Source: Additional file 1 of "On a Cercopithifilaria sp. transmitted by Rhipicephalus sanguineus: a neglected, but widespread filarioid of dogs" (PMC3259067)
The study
The authors survey dogs in Italy, Spain and Greece for a Cercopithifilaria sp., a filarial nematode whose first-stage larvae (microfilariae) live in the skin. They examine skin samples by microscopy and PCR, and dissect brown dog ticks (Rhipicephalus sanguineus) collected from dogs to look for larvae of the worm.

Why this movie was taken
It documents one microfilaria found in a dissected tick. Ticks were opened in a few drops of sterile saline, a drop of 1% methylene blue was added to help show larvae, and a coverslip was placed on top. The preparation was viewed by light microscopy at 10x and 40x; which one was used here is not stated. There is no fluorescent marker. It is a single panel without labels, clock or scale bar; the frame interval is not given. Earlier work describes skin microfilariae of this species as about 187 µm long, unsheathed, with a rounded head. The paper does not name the other objects in the field.

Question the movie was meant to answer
What does the microfilaria look like in this preparation, and what, if anything, does it do over the recording?

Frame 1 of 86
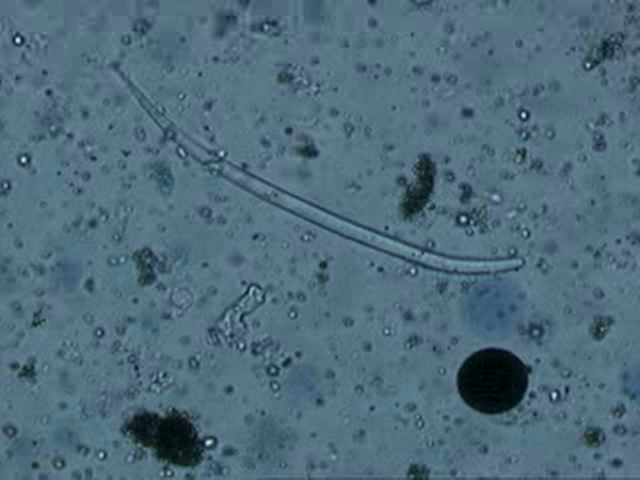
The animal here is a *Cercopithifilaria* microfilaria, a first-stage larva released from a dissected tick. In the filarial cycle known from other work, a tick takes up these larvae from the dog's skin as it feeds, and those that establish in it moult to the infective third stage. A nematode larva moves with longitudinal muscles only, which bend the body against internal pressure and an elastic cuticle. The recording can therefore test whether this larva's muscles still work after dissection, in saline with methylene blue.

At this moment the larva lies extended in one shallow curve, with neither coils nor tight bends. Its smooth, sharply refractile edges suggest an intact cuticle. One end is blunt and rounded, probably the head, and the other tapers to a fine point, probably the tail. No loose sheath is obvious beyond either tip, which fits an unsheathed species. The interior is pale, without a clearly stained column of nuclei, so little dye seems to have entered. That would fit a living larva but does not prove it.

The surrounding granules and dark clumps are probably tick tissue and digested blood; the opaque sphere cannot be identified. One posture cannot distinguish a resting larva from a dead one.

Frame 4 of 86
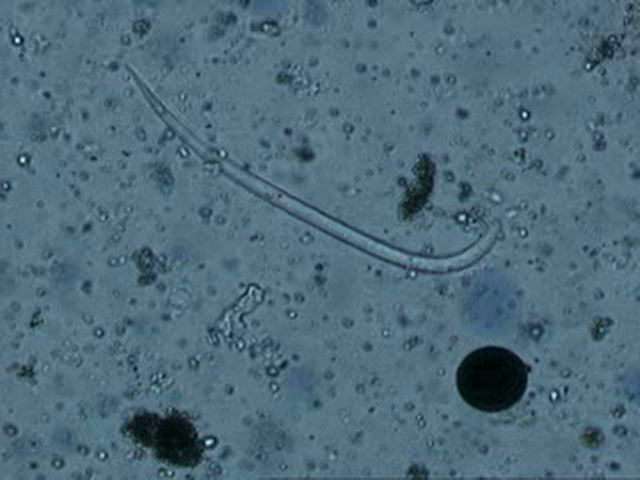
The larva is alive: it actively bends its blunt, probable head end, so its nerves and body-wall muscles still work after dissection, in saline with dye. This end first blurs at the tip, as it moves or tilts out of focus, then swings up into a hook, deepening a curve that was already there. Nearby granules and the opaque sphere hardly move, so fluid flow is not carrying the larva.

Longitudinal muscle on the inner side of the hook is probably shortening while the opposite side lengthens, with internal pressure keeping the body from buckling. The bend stays within roughly the front quarter, and the mid-body holds its line, which suggests local muscle control rather than a whole-body wave.

The tail tip also draws away from a particle it had seemed to touch. The body may be sliding slightly headward or the tail may be bending; net travel is not yet established.

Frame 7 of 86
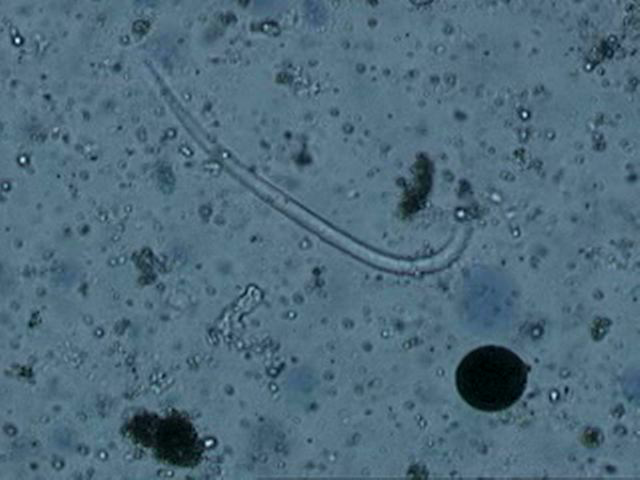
The larva now bends both ends toward the same side, turning its local head hook into a deeper, asymmetric C. The change is slight at first and then quickens: the probable head swings back toward the body while the tail swings inward, bringing the tips closer together. The middle shifts much less, so this is active bending rather than drift.

Longitudinal muscle along the concave side is probably contracting over much of the body while the opposite side relaxes and stretches. In other nematodes, such bends run in the dorsoventral plane. Both ends move almost together, with no clear wave travelling between them, so this looks more like flexing in place than swimming.

Both tips also blur, probably because they tilt out of the focal plane, so any apparent shortening need not be real. The tail's earlier shift now looks more like bending than headward sliding, and the activity no longer appears confined to the front quarter.

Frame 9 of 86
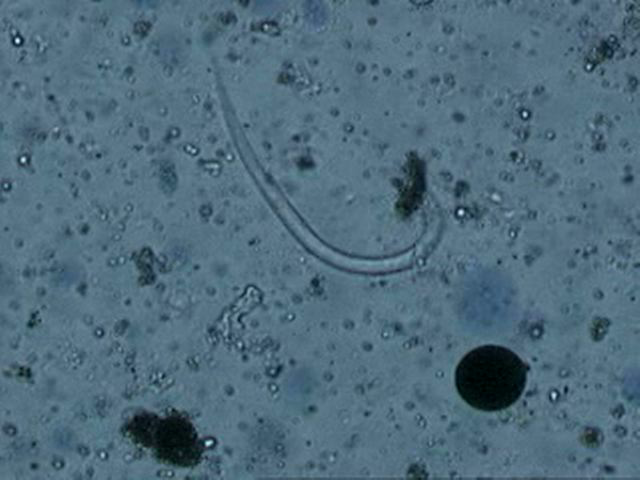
The larva's bend now spreads from near the probable head into the mid-body, closing the shallow C into a rounder, nearly U-shaped curve. The formerly straight middle curves, the tail sweeps inward by several body widths, and the head end draws back toward the same side. Longitudinal muscle along the concave side is therefore probably shortening further back than before.

The deepest curvature also shifts tailward, weakening my earlier reading of flexing without a travelling wave. It could be the start of a head-to-tail wave, or simply contraction recruited along more of the body; a following bend toward the opposite side would favour a wave.

Small particles and a dark clump beside the larva shift slightly while distant debris stays put, so the larva is probably pushing the nearby fluid rather than being carried by it. The head end remains blurred, probably because it leaves the focal plane, so the abrupt edge behind it need not be damage.

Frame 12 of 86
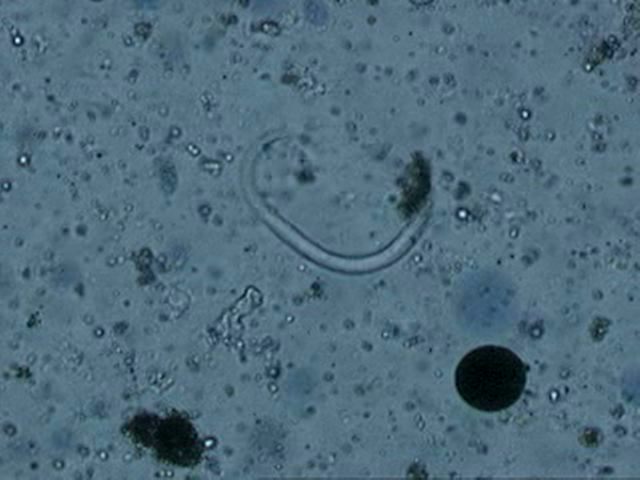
The larva curls further, from a U into an almost closed ring, by bending both ends hard toward the same side. The tail, which had trailed out nearly straight, whips inward within a frame or so and hooks over, adding a second bend separated from the first by a straighter stretch of body. The longitudinal muscle on the inner side is probably contracting strongly in the tail third as well.

The probable head curls past the dark clump. A blunt rod briefly emerges on its far side, in line with the body, then disappears, having withdrawn or tilted out of focus. The clump tips slightly, so the larva is probably nudging it.

As the tail hooks, the body nearest the clump straightens somewhat, which is what a tailward wave would produce. All bends still face one way, however, so coiling remains equally possible, and the mid-body has barely travelled.

The abrupt edge behind the head is gone and the outline runs smoothly there, supporting a focus effect rather than damage.

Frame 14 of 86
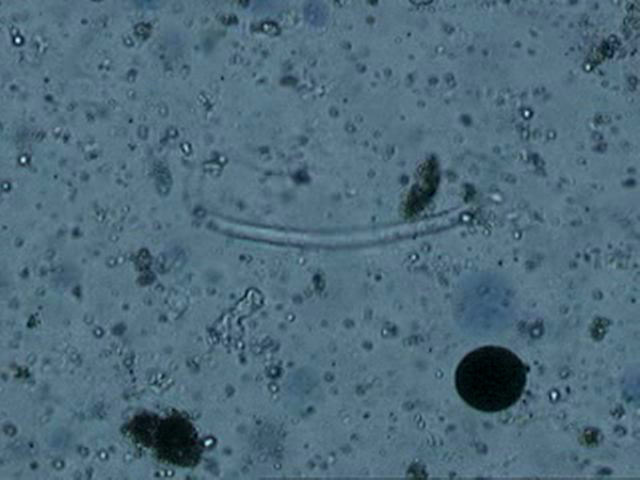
The larva springs open. Its middle unbends from the near-closed ring to a shallow arc within about two frames, faster than the coil built up. Muscle on the inner side has probably relaxed, while opposite-side muscle and elastic recoil of the pressurised cuticle straighten the body; the movie cannot separate these contributions.

The front and middle straighten first. The tail third still appears as a faint, out-of-focus hook continuing beyond the sharp part of the body, so its muscle is probably still contracted. Straightening that lags toward the tail adds some support for a tailward wave, but no bend toward the opposite side has appeared, so coiling and release remains possible.

As the front swings outward, the mid-body shifts toward the former inside of the ring, as expected when a free body pushes against viscous fluid. The adjacent dark clump turns as the larva sweeps along it, while distant debris stays put. This looks like recoil in place, with no sustained travel yet shown.

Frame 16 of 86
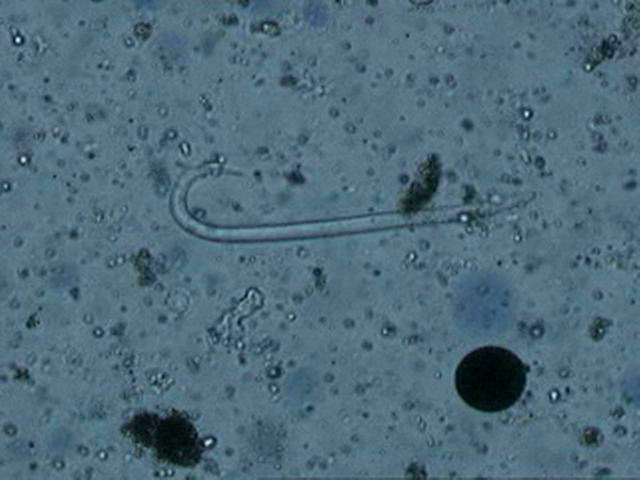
The larva finishes straightening its front and middle while keeping the tail bent, so its muscles are now working differently along the body. Most of the change comes in one frame: the shallow arc flattens into a nearly straight shaft, and the resulting J-shape then barely moves. Muscle on the inner side of the tail hook is probably still contracted, while the two sides further forward are closer to balance.

The hook, faint before, comes into focus and ends in a fine thread, confirming that it is the continuous tail and not debris. With curvature now lost from the middle but kept at the tail, a tailward wave gains some support. No opposite bend follows, however, so uneven release from a coil would look the same.

The probable head reaches past the dark clump, but its tip now looks narrow rather than blunt. Tilt out of focus could thin it, so the head assignment remains provisional. The clump hardly moves, and net travel is still not shown.

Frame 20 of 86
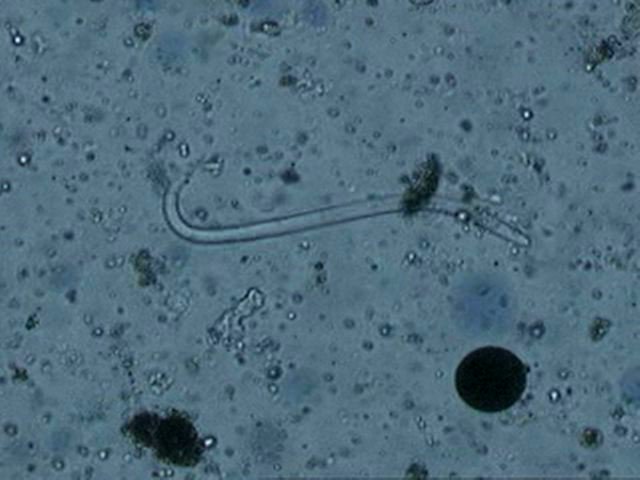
The larva now bends its front end toward the opposite side while its tail stays hooked the original way, turning the J into a shallow S. The front first straightens, then swings steadily across over about four frames, pivoting near the dark clump. Longitudinal muscle on the formerly stretched side is probably contracting there, while the original side remains shortened in the tail. Elastic recoil alone would only straighten the body, so this reversal points to active, alternating muscle control.

This is the opposite bend that earlier notes were waiting for. A new bend at the front while the old one persists at the tail favours a head-to-tail wave over simple coiling and release, although the new bend has yet to be seen moving tailward.

The leading tip regains its blunt, rounded outline, supporting its identification as the head and tilt as the cause of its narrow look. The tail hook opens slightly and its fine tip fades, probably out of focus. The clump barely moves and the larva gains no clear ground.

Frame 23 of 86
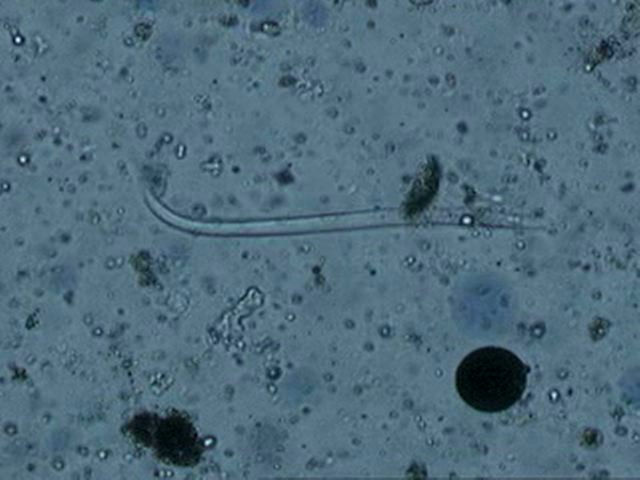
The larva lets the opposite-side bend at its front relax and begins to open its tail hook, though a distinct bend still remains in the tail. It first holds the S almost still, then unbends at both ends over about two frames. The head swings back to line up with the shaft, and the tail hook opens outward but stays turned by roughly 50 degrees. Muscle that was shortened on opposite sides of the front and tail is probably relaxing in both places, helped by the elastic cuticle and internal pressure.

The front bend fades where it formed instead of moving tailward, which weakens the case for a full head-to-tail wave that I favoured in the last note. Local bends made and released separately now fit at least as well, although active pull by the opposing muscle could also contribute.

Both tips reach further outward as the body straightens, so this is extension in place, not travel. They also blur and thin, probably by tilting out of focus. The dark clump barely moves.

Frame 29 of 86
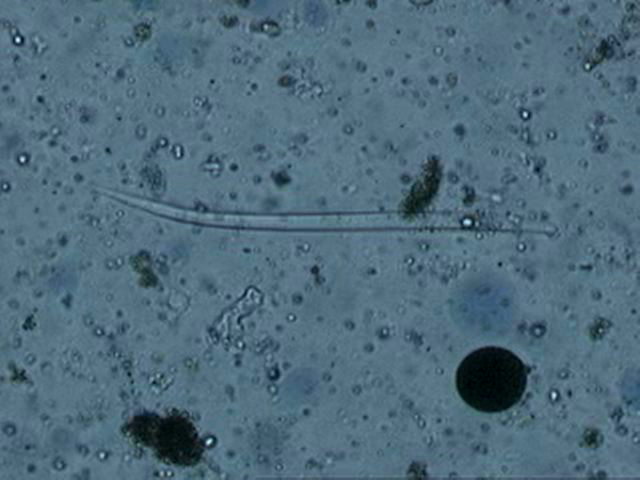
The larva finishes relaxing out of its tail bend and comes to rest almost straight. The tail opens outward quickly over the first three frames or so, then slows and nearly stops, leaving only a gentle curve toward the original side.

A slowing return with no overshoot into an opposite bend fits muscle on the inner side letting go, while the pressurised, elastic body straightens against viscous fluid. A gentle pull by the opposing muscle could look the same. The residual curve may be slight muscle tone or the body's resting shape.

The mid-body shifts only slightly toward the bend's former inside as the tail swings the other way, so this is still unbending in place, without net travel. The tail now shows its full fine taper. At the opposite end only one edge of the body is in contrast and loose granules lie against the tip, so its thin look says nothing against its being the head; that identity stays provisional.

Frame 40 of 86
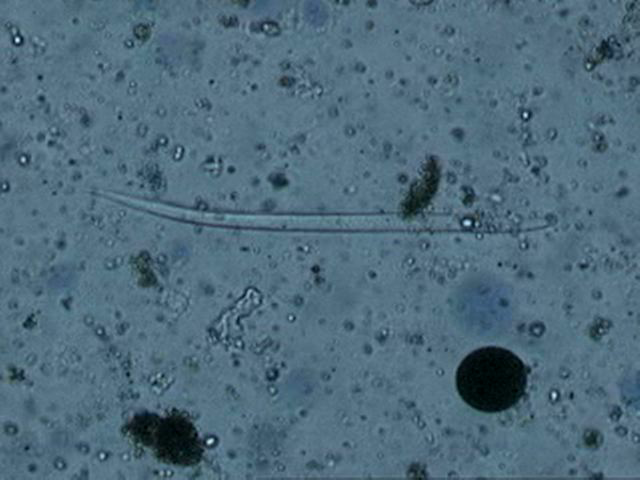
The larva rests for most of this interval, then begins a new bend at its provisional head. The tip, which pointed very slightly away from the dark clump, creeps into line with the shaft, then curves toward the original bending side over the last few frames. Longitudinal muscle on that side of the tip is probably beginning to shorten. Elastic straightening could explain the first part, but not a bend that continues past straight.

The mid-body and the gently curved tail stay almost unchanged, and granules beside the tip hold their places, so neither drift nor fluid flow is moving it. The earlier coil also started with a hook at this end, so activity may be restarting there. In *C. elegans*, head muscles can be controlled partly separately from the rest of the body, and something similar is possible here.

The tail's steady curve through this pause makes a resting shape or low muscle tone more likely than unfinished relaxation.

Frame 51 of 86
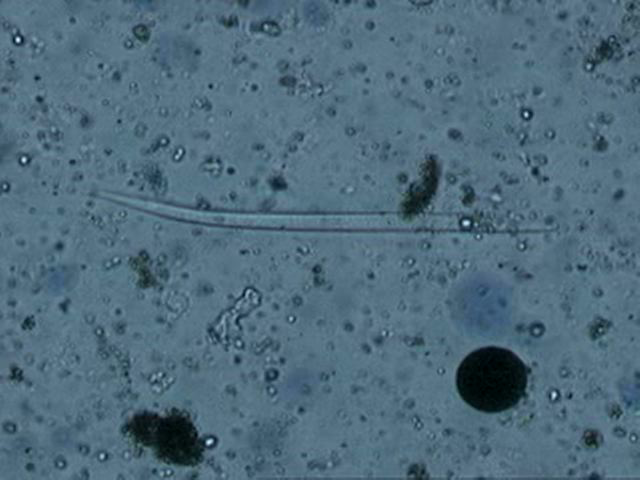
The larva lets go of its new head bend instead of building it into another coil. The curve at the provisional head deepens slightly at first, then opens over about three frames until the tip lies in line with the shaft, where it stays for the rest of the interval. Muscle on the inner side of the tip probably contracted briefly and then relaxed, with the pressurised, elastic body returning it to straight. The absence of a swing past straight means that no pull from the opposing muscle is needed, though a weak one is possible.

The bend never spreads behind the tip. The mid-body and the gently curved tail hold their shape, so my suggestion that the earlier coiling might be restarting is not borne out. A small, separate head flexion fits better, and it supports local control of the head muscles.

Granules beside the tip stay put, so flow did not move it. The larva is quiet again and has not travelled.

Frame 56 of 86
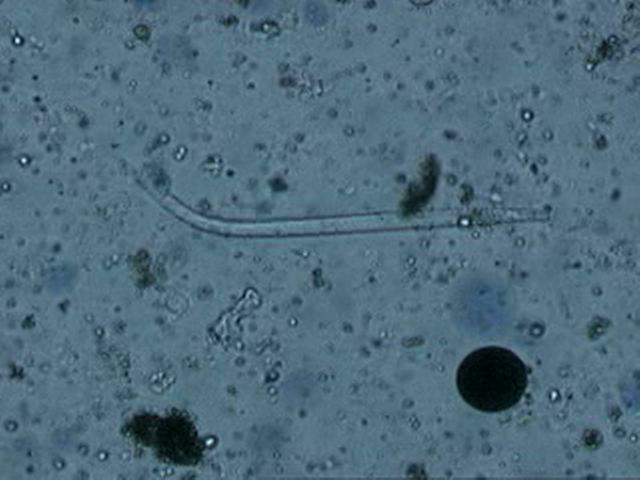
The larva becomes active again, bending first at the provisional head and then at the tail, both toward the original side. After a brief rest the head tip flexes within about one frame and holds while the tail stays unchanged. The tail third then swings sharply inward in a single frame, and the head bend flattens. Longitudinal muscle on the same side is probably shortening first at the front and then near the tail.

The shaft between stays almost straight, so a bend cannot be followed down the body. Separate head and tail contractions fit best, though a fast wave could pass between frames; distant debris also rearranges unusually at both steps, so frames may be missing there and the bends need not be as abrupt as they look. The earlier head flexion ended alone, so a head bend need not lead to a tail bend.

The shaft tilts as the tail swings, shifting outward near the tail bend, probably as a reaction to pushing fluid, while the head tip barely moves. There is still no net travel. The dark knob at the flexed head tip is a separate round particle that the tip swings against, so it says nothing about which end is the head. The tail tip blurs out of focus.

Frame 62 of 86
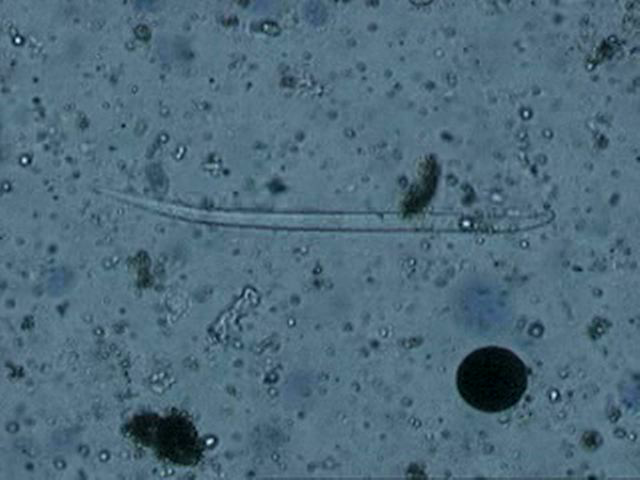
The larva deepens its tail bend, holds it briefly, then releases it and returns to its nearly straight resting posture. The tail third swings further inward over two frames, opens slowly over the next few, then appears almost straight one frame later. Longitudinal muscle on the inner side probably stayed contracted and then let go, with the pressurised, elastic body driving the recoil. Distant debris also rearranges more than usual at that last step, so frames may be missing and the release need not be a snap. Opposing muscle may have helped, but the tail is not seen past straight. It settles into the same gentle curve as before, which supports a resting shape.

The tail bend grows and fades in place, so local flexion still fits better than a travelling wave. As the tail opens, the provisional head curves slightly toward the original side, again suggesting partly separate control of the two ends. The outline of its tip is rounded and distinct from the dark particle beside it, strengthening its identification as the head.

A dark patch that seemed to lie in the tail stays behind when the tail leaves, so it is separate debris, not stained anatomy. The shaft tilts back, with no clear net travel.

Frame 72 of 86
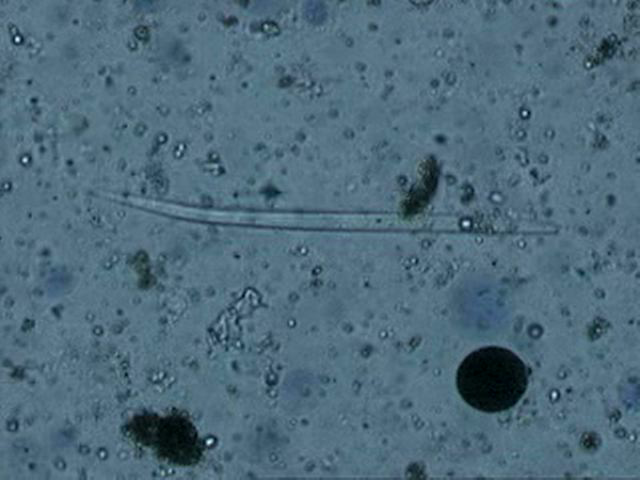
The larva relaxes its last head bend and goes quiet again. The slight curve at the provisional head opens over about five frames until the tip lines up with the shaft or points very slightly away from the clump. It then holds still, while the mid-body and gently curved tail stay almost unchanged.

Muscle on the inner side of the tip has probably let go, with the pressurised, elastic cuticle straightening it. A weak pull from the opposing muscle cannot be excluded. The head bend again ends without spreading backward, so this third small head flexion to fade in place adds support for local control.

The larva has returned to the same posture it held in the earlier pause, which further supports a resting shape, and the stillness is a pause rather than death. As it straightens, the tip draws away from the dark particle beside it and keeps a blunt, rounded outline about half the mid-body width, so its identification as the head stands.

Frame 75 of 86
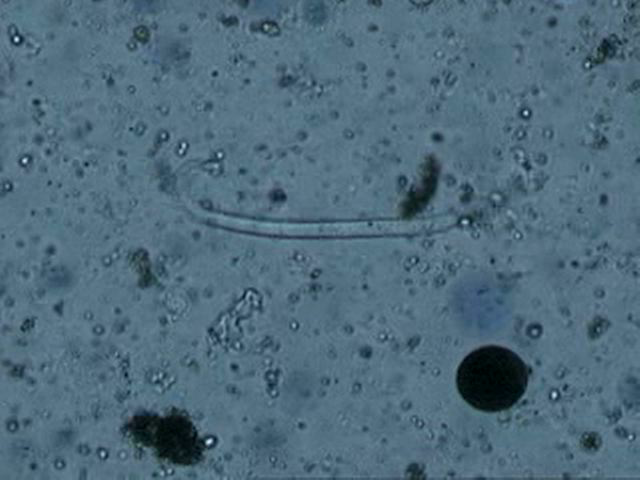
The larva breaks its rest with a bend at both ends toward the original side, returning to the kind of shallow C that preceded its first coil. It holds still for two frames; by the next frame the tail third has hooked sharply inward and the front has curved up near the dark clump. Longitudinal muscle on the inner side is probably contracting strongly near the tail and more moderately at the front.

The middle bows only slightly and shifts outward, away from the side the ends sweep into. A nearby dark particle shifts too, as expected if the larva is pushing the fluid around it, while large distant debris stays put. Small distant granules rearrange more than usual in this step, so frames may be missing and the onset may be slower than it looks.

Both ends having bent by the same frame suggests that they can be recruited nearly together, so the partly separate control suggested earlier may not be the whole pattern. A fast wave, or one passing in unrecorded time, cannot be excluded. The front fades beyond the bend, probably by tilting out of focus, so the head's identity gains no new support.

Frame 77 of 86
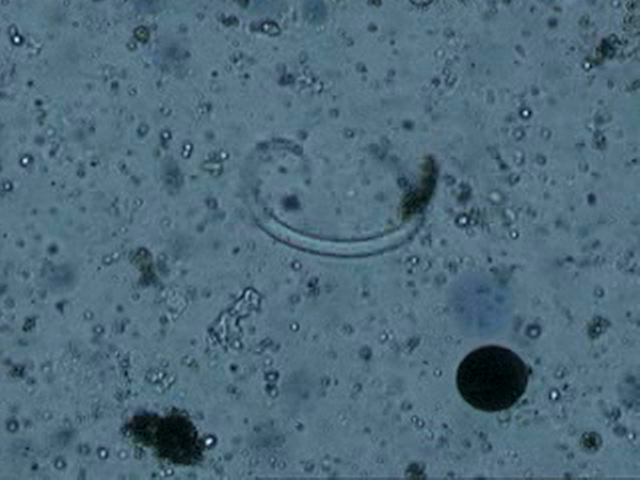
The larva coils again, drawing its shallow C into a deep, almost closed ring within two frame intervals, fewer frames than the first coil took; with uneven frame spacing possible, this need not mean it is faster. The bend spreads into the nearly straight middle, slightly at first and then strongly, while the tail curls over and the front rises behind the dark clump. Longitudinal muscle on the inner side is probably now contracting along most of the body.

In the first coil the front bent first and the tail hooked last. Here both ends were already bent before the middle followed, which fits broad one-sided contraction better than a single head-to-tail wave. Repetition toward the same side suggests a favoured bending direction.

The mid-body moves outward as the ends sweep in, and small particles near both ends are drawn along while distant debris stays put. The larva is therefore moving the local fluid, without demonstrated travel. The clump and defocus obscure the front, so its tip cannot be placed securely.

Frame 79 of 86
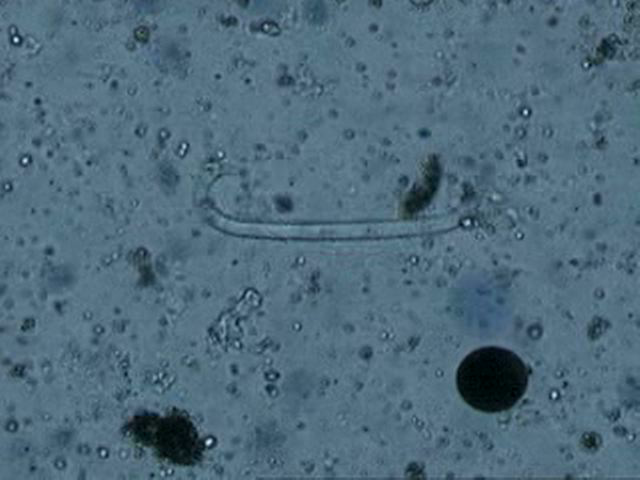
The larva briefly holds its second coil, then is found open one frame later. The middle barely changes at first, while both ends come into focus: the tail is tightly curled to a fine point, and the front emerges beyond the dark clump as a thicker, narrowly rounded tip. Last note's unplaced front is therefore the arm curling behind the clump, and the contrast between the tips modestly supports the head assignment.

Muscle on the inner side has then probably relaxed along the front and middle, with opposing muscle, elastic cuticle and internal pressure straightening them. Debris rearranges strongly across the field in this step, so frames may be missing and the speed of release is uncertain. The tail keeps a faint hook, so its muscle is probably still contracted. The first coil also opened front and middle first, making this tail lag a repeated pattern; it could reflect a fast wave or uneven release.

The mid-body again recoils toward the ring's former inside. The front now reaches past the clump because the body has unfolded, not because it has clearly travelled.

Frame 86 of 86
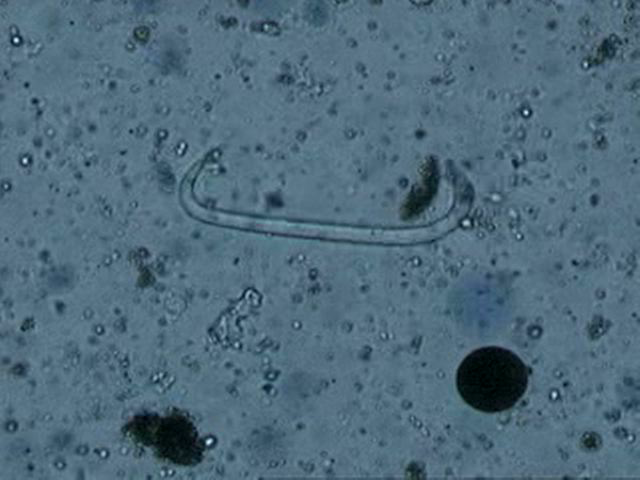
The larva finishes releasing its second coil at the front, then starts a new bend there toward the original side. Over the first three frames the front reaches out almost straight beyond the dark clump and its tip comes into focus as a smooth, blunt, rounded end, the clearest support yet that this is the head. It then curls up behind the clump, deepening steadily to the last frame. Inner-side longitudinal muscle there probably relaxes, then shortens again.

Meanwhile the tail comes into focus as a tight hook that gradually opens but never straightens, so its inner-side muscle is probably easing off without fully letting go. With the middle almost straight, the two ends are changing in opposite ways. That again supports partly separate control, although a new head bend following an older tail bend would also fit a wave.

After the first coil the front swung to the opposite side; here it does not, so coil and release is not a fixed sequence. The shaft tilts as the ends move, but distant debris stays put and clear travel is still absent. The recording ends with the larva alive and flexing in place.

